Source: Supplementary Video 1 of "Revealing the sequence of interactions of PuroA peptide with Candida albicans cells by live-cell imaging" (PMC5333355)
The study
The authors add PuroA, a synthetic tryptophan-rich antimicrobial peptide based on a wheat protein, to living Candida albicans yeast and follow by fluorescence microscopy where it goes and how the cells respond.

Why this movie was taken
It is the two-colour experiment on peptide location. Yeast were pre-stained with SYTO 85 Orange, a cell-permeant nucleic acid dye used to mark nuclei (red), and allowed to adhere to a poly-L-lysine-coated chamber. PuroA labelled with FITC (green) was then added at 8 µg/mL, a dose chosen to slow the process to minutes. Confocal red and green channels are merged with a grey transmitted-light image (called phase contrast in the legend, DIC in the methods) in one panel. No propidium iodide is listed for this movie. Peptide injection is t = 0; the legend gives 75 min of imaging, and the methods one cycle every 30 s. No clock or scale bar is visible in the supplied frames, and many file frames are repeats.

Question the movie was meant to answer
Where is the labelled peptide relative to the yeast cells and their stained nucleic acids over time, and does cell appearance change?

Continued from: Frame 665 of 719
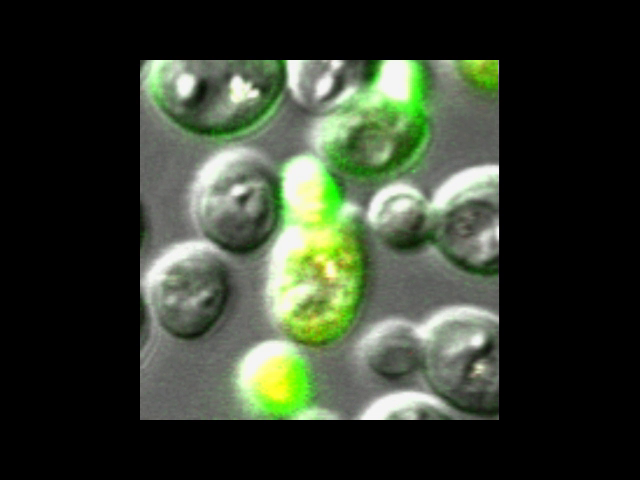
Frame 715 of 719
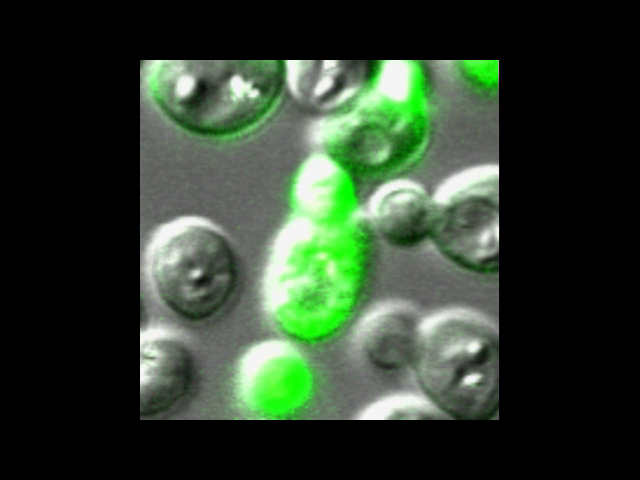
PuroA continues to load the touching pair. In the larger partner, FITC becomes denser through the cytoplasm until the centre is nearly as bright, leaving a mottled, weaker patch without a sharp boundary, although parts of the cell are too bright to measure. That fits a disrupted vacuole surrounded by peptide-bound cytoplasm, but a compressed, intact vacuole is still possible. The yeast at the upper corner of the view also becomes heavily loaded.

SYTO 85 signal dims and then nearly disappears within two images. It goes from loaded cells, from the moving specks in little-filled cells and even from the faint background of the empty medium, so the recording channel was almost certainly turned down or lost. Peptide overlap with nucleic acids can no longer be judged. The trace left in the loaded cells is under a tenth of their FITC signal where that can be measured.

The large upper cell gains FITC in its cytoplasm around a vacuole that is still bounded and dimmer, so its vacuolar membrane seems to resist longer. The filled cells keep their shape without bursting, probably held by their walls. Loose yeast tumble away or pass by almost unlabelled, so even late in the movie susceptibility or exposure differs widely between cells.

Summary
PuroA carries three positive charges and five tryptophans and permeabilises negatively charged model membranes (PMC3788796); this movie shows binding well before bulk entry. Times assume 719 frames span 75 min evenly, so they are approximate.

At 1–3 min FITC-PuroA is barely detectable. By 18–32 min it outlines several plump, unfilled cells. At about 42–44 min the vacuolar granule in the larger partner of the touching pair stops moving and never restarts. From about 50 min the small single cell and a neighbour of the large upper cell gain FITC and SYTO 85 together, so their plasma membranes have probably failed. The touching pair shows interior peptide at about 62 min, and both partners then fill; the larger one's paler, vacuole-like centre loses its boundary by 69 min. At 75 min the large upper cell still has a bounded, dimmer vacuole within labelled cytoplasm. Filled cells keep their outlines, probably because their walls hold, while several neighbours remain almost unlabelled.

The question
Partly answered. Peptide location is clear at cell scale: FITC-PuroA is first at the envelope (frames 169 and 307), then inside some cells (511 onward), apparently entering cytoplasm before vacuoles (599 and 715). Wall and plasma membrane cannot be separated. A lack of internal FITC does not prove an intact membrane: in the companion movie, propidium iodide enters peptide-rimmed cells first and FITC builds up inside afterwards.

The relation to nucleic acids is unresolved. PuroA binds DNA in vitro (PMC3788796), but SYTO 85 here often marked mobile granules rather than clear nuclei. FITC and SYTO 85 rose together in filled cells (511–665), where autofluorescence or dye redistribution could contribute. The late SYTO 85 loss affects even the empty medium, so it is a channel change rather than a cell response.

Appearance does change: contents become coarse or lose contours without obvious bursting or shrinkage. Near frame 599 the field shifts, FITC recording nearly doubles and SYTO 85 recording halves, so brightness cannot be compared across it and a time gap is likely.

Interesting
Loss of vacuolar motion may be an early sign of injury. The larger partner's granule halts about 20 min before FITC clearly fills its cytoplasm, while specks in an unfilled cell keep moving until their dye signal is lost. In the companion movie, vacuolar contents freeze as propidium iodide enters. The halt itself is clear; that it marks membrane failure here is only moderately likely, because the granule could have stuck to the membrane. Adding a permeability dye to this experiment and tracking granules would test it.

Vacuoles may resist PuroA longer than the plasma membrane, perhaps because their lipids differ. The upper cell's bounded, dimmer vacuole supports this; vacuolar failure in the larger partner is uncertain. A related pattern is known for histatin-5, where most Candida albicans cells with cytoplasmic peptide still had vacuoles that excluded it (PMC2568956). Three-dimensional imaging with vacuolar membrane and lumen markers would test the order.

Loose yeast remain almost rimless beside loaded cells. They may have arrived late, bound less peptide or had different surfaces. Low labelling is clear; resistance is not established. Tracking adherent and loose cells from peptide addition, under matched exposure and with wall-charge measurements and a viability dye, would separate these explanations.

